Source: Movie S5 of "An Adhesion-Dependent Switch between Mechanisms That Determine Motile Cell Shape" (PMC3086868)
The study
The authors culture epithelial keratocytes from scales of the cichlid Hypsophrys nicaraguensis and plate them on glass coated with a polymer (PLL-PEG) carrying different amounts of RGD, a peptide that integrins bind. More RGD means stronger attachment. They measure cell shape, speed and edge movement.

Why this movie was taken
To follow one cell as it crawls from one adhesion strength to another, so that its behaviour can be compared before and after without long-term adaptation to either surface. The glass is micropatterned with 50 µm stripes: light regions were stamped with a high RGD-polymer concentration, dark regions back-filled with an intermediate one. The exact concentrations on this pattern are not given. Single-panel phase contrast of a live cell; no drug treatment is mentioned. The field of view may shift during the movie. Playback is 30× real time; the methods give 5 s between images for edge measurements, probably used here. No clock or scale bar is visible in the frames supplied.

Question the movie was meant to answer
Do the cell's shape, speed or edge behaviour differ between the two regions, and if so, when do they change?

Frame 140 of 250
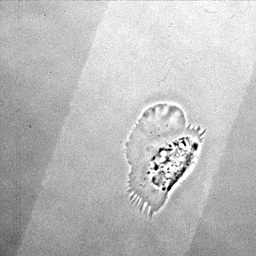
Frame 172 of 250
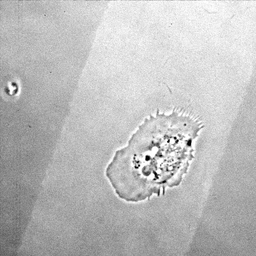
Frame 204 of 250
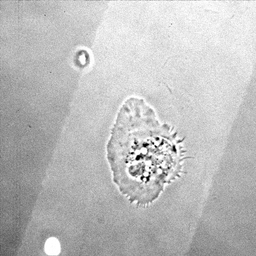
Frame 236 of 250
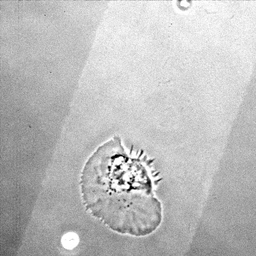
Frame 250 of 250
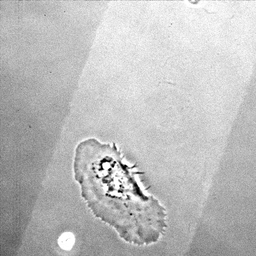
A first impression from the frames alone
A new lobe starts when the previous one stalls, suggesting cell-wide competition. Seen: the lower lobe has lengthened and is slowing at 121, and the next lobe is present by 129; the upper lobe reaches the body's upper corner at 150-157, and a small bulge appears on the opposite flank at 157; the upper arm stops at 200-207, and the middle lobe is large by 214; the lower lobe turns spiky at 242, and the upper lobe is out by 250. Established: membrane tension couples protrusion across a keratocyte. Inference: a growing lobe may suppress others through tension or a limited actin pool, and its stall releases them. The notes mostly favour local recovery of actin assembly, which alone does not predict this timing.

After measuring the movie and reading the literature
On sticky glass, lobes mostly take turns
In one crawling fish skin cell on a very sticky surface, all five new lobes rose within about half a minute of an older one fading, but a second cell on a sticky surface kept that timing for only one of five lobes, so turn-taking is real in the first cell and its cause and generality are untested.

First, what is missing. The cause was not tested: a phase movie carries no tension or actin signal. Only two high-adhesion cells are available, and the second does not show the tight timing. I did not simulate a local travelling oscillator, the main rival.

The observation holds in this cell. After outlining it in each frame and mapping edge velocity, I find five successive waves at and after the crossing to the sticky stripe. All 5 of 5 begin within five frames of the end of the previous one (-1, -1, +4, +5, 0), while the rest period at each birthplace ranged from 14 to 51 frames. The stage was still and area varied by 2.6%. Re-placing the same waves at random, with a local refractory period, gives exactly one active wave in 61-67% of frames against 91% observed (p about 0.01), but from four or five waves.

The interpretation is only partly borne out. In Movie S3, 1 of 5 usable onsets lies within five frames of a stall; three start 11-20 frames earlier, and two lobes can grow side by side. S3 still favours one lobe at a time, weakly (p 0.02-0.07 with a refractory period). In the main movie, one stall of six, that of the lower arm of a split wave at about frame 180, was followed by no new lobe, and one lobe crept forward for ten frames before its predecessor stopped.

Sharing of growth is also mixed. As the lower arm of the split wave stopped, the upper rose from 8 to 114 px/frame, in 1 of 1 split. In S3, total gain was similar with one or two lobes (214 and 223). In S5 it was not (108 and 67), and it dipped to about 51 during the split. A fixed budget is therefore contradicted in the main cell.

I put loose cell-wide coupling at about 45% and local recovery with lateral travel at about 40%. Tension, an actin pool and retraction at constant area cannot be told apart here.

The paper plots this same cell in Fig 3H, where the waves and the split are visible, and favours titration of activators by adhesions. I found no lag analysis, but Fig S2 and Text S1 were not opened. Competition of fronts through tension is known in neutrophils (PMC4900667). What remains new is a timing measurement in one cell, with a second cell that agrees only in part.

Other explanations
A. Local recovery with lateral travel, the mechanism class the paper favours: travel time and recovery time happen to match. For: travelling bands, side switching, overlaps in S3 (4 of 5 onsets off the stall). Against: S5 rest 14-51 frames, and the short first wave (about 19 frames) is followed at once. But rest lengthens with time after crossing, as an adapting local clock would give. A local travelling oscillator was not simulated; my null kept only a refractory time. About 40%.

B. Retraction-limited growth: release of the rear and sides sets total gain and lobes divide it. For: near-constant area, gain and loss tracking each other. It is one form of coupling, included in the 45%, and not separable here from tension or an actin pool.

C. Chance alignment: p about 0.01-0.02 in S5, 0.02-0.10 in S3. About 13%.

D. Artefact: stage still in S5 after 108; S3 jumps at 74-80, 169, 261 were masked in the arc counts; lobes visible by eye. About 2%.

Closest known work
Nearest opened: PMC4900667 (passages): in neutrophils membrane tension is a long-range inhibitor that lets fronts compete, with perturbations and a simulation of two sites sharing tension. Same idea as the reader's; differs in cell, in having mechanism tests, and in having no serial waves on high adhesion. What is left as new is only the measured timing in this keratocyte.

PMC3086868 (opened, source): plots the same waves; no lag analysis found.

PMC7465517 (abstract only): amoeboid cells usually have one extending pseudopod. PMC7725310 (start of abstract only): start and stop of about 4000 pseudopods.

The authors' promised wave model (recalled as Barnhart et al. 2017) was not found openly and may already contain this.

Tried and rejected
Fixed total growth: held in S3 (214 vs 223 px/frame), failed in S5 (108 vs 67; dip to about 51 in the split). Strict stall-first order: lag sign depends on wave and threshold. 'No lobe starts mid-surge': contradicted in S3. Fixed local rest as sole timer: disfavoured in S5, not excluded. Circular-shift onset test: biased, dropped. First segmentation gave no output. PMC3308728 not available. Not run: simulation of a local travelling oscillator; gain analysis without wave births and deaths; S1 measurement; any test of tension or actin pool.

